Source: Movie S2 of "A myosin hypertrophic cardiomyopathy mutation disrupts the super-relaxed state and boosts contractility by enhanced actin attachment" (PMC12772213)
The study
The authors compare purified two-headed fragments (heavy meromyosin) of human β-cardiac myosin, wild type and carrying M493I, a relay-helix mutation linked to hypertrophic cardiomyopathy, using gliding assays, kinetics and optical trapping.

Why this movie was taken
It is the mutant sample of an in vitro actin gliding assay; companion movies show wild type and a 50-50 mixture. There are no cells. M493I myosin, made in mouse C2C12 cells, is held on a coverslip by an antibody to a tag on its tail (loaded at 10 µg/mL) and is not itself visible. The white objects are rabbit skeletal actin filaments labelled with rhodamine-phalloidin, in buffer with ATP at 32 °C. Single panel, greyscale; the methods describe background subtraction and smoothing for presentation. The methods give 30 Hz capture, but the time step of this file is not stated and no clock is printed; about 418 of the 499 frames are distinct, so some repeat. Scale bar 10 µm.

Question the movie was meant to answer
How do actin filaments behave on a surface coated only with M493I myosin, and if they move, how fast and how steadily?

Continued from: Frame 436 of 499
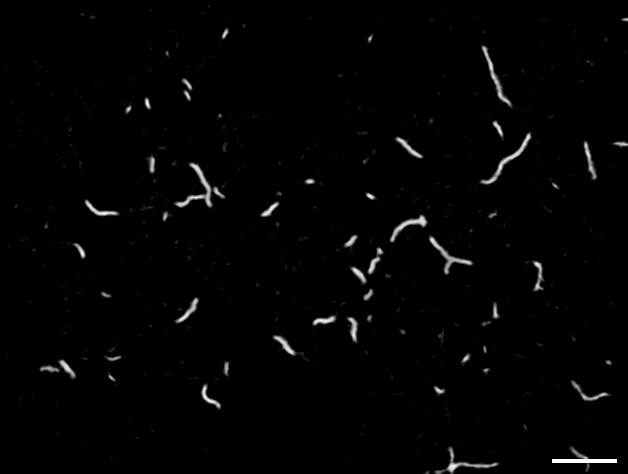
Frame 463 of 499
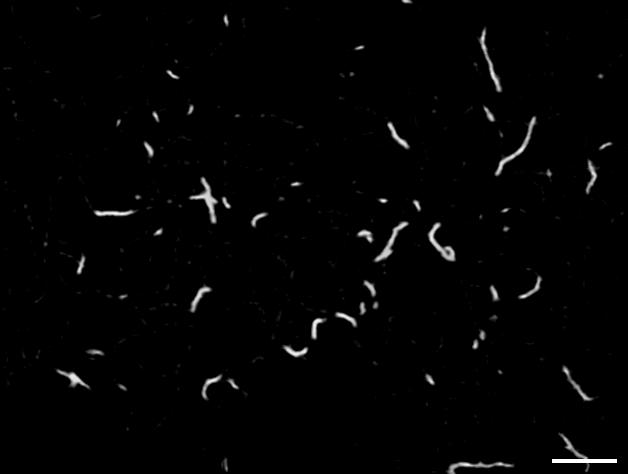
M493I heads now carry the horizontal filament at left under or over the long one it met. Its tip begins to emerge on the far side, making a cross, while its rear advances about 2.2 µm and the long filament slides on through. Below the centre, the T is resolved as a crossing: the upright filament's rear has passed through the crossbar and its remainder lies toward the edge of the field. The crossbar, now nearly 10 µm long, has almost drawn its own rear past the junction.

The fragment at the arched filament's rear departs on its own heading. At the other end, that filament's tip meets an oncoming short filament and overlaps it, while its rear moves about 2.7 µm. The L-shaped filament now carries a small loop at its rear. The short filament that had met its flank has crossed it and curled its tip back around, so the loop is made by two filaments rather than a self-knot; the L-shaped filament's rear still advances.

Three short filaments below centre bend their tips in different directions, fitting independent steering. Most filaments cover about 2.2 to 3 µm in these 27 frames, again near 0.1 µm per frame, without a clear stall.

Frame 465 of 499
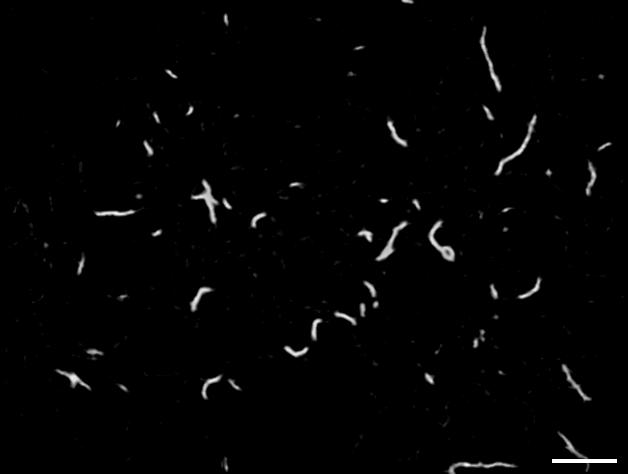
M493I heads move actin only slightly over these two frames, and no contact resolves. Where displacement can be read, it is typically about 0.2 µm, at the edge of what can be measured here. This matches the earlier pace of about 0.1 µm per frame, but is too short to test whether the speed has changed.

The cross at left persists, with the long filament apparently still creeping along its own axis, so the contact is not obviously holding it. The loop at the rear of the L-shaped filament also stays closed, with the second filament still curled around it. Likewise, the arched filament's tip still overlaps the oncoming short one. Such brief persistence is expected, because at this rate a filament 1 to 2 µm long needs some 10 to 20 frames to clear a crossing, and it should not be read as stalling.

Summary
Anchored M493I myosin heads turn ATP energy into actin sliding. Each head binds, swings its lever arm, then stays attached until ADP leaves and ATP frees it; the free actin moves, and its polarity sets the direction. The file gives no clock, so frames are the only times. Sustained gliding was clear by frame 72 and continued throughout, at a median of about 0.09 µm per frame (most filaments 0.07–0.10), without run-down. Frames 463–465 were too close together to test speed.

Tips steered and bodies followed, most sharply through the hairpin of frames 320–365. Opposed filaments passed each other at frames 130–171 and 275–320. Branches and apparent joins usually resolved into separate filaments, as in the central pair (150–212) and the T near the bottom (411–463). Breakage was rare: two filaments probably snapped at sharp bends (91–130), their pieces adding up to the earlier length. Filaments of about 10 µm were present at both frame 48 and frame 465, so extensive fragmentation is not evident, although the median measured length fell from about 3.4 to 2.4 µm as filaments entered and left the field.

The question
The movie answers this partly. Surfaces coated only with M493I clearly support directed gliding: displacement along filament axes at frames 48–72, in many directions, excludes flow or drift. Movement is steady: the median stays between 0.085 and 0.090 µm per frame in every 50-frame stretch, and the average advance is positive at every frame step. Almost no filament falls below a third of the usual rate over ten frames, and the few apparent cases are mostly overlaps that disturb the measurement.

Absolute speed is not answered. I cannot convert about 0.09 µm per frame into µm/s, because the 30 Hz capture rate need not be this file's time step. Measured the same way, the companion wild-type movie gives about 0.31 µm per frame and the 50-50 mixture about 0.10. If the three files share one time step, M493I is roughly 3.5 times slower than wild type and dominates the mixture, as expected if slower-detaching heads hold back faster ones. That shared time step is an assumption, and the movies cannot separate stroke size from attachment time.

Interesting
1. Fragments of 1–1.5 µm glide almost as fast as filaments longer than 4 µm (about 0.083 against 0.087 µm per frame). Heads are probably plentiful enough that their attached lifetime or the drag they share sets speed, not their number. I am confident of the observation, moderately of the cause. Test by tracking speed against length at falling myosin densities, while varying ATP and ADP; trapping can measure stroke and attachment time.

2. Opposed filaments pass through contact without obvious slowing (130–171, 275–320, 411–436). Flexible tethers may let neighbouring heads serve either polarity, while contact adds little drag. Passing is certain; the mechanism is a guess. Test with polarity-marked actin, subframe tracking and shorter or stiffer tethers.

3. One filament followed a hairpin about 1 µm in radius, then straightened without visible breakage (320–365), whereas two others probably broke at bends. Motors probably help force and hold such bends, given actin's known stiffness, and myosin forces are known to fragment actin in gliding assays [PMC7948409]. I am confident of the hairpin path, less so of the force source. Test by measuring tip curvature and breakage across head densities and ATP levels, in mutant and wild type.

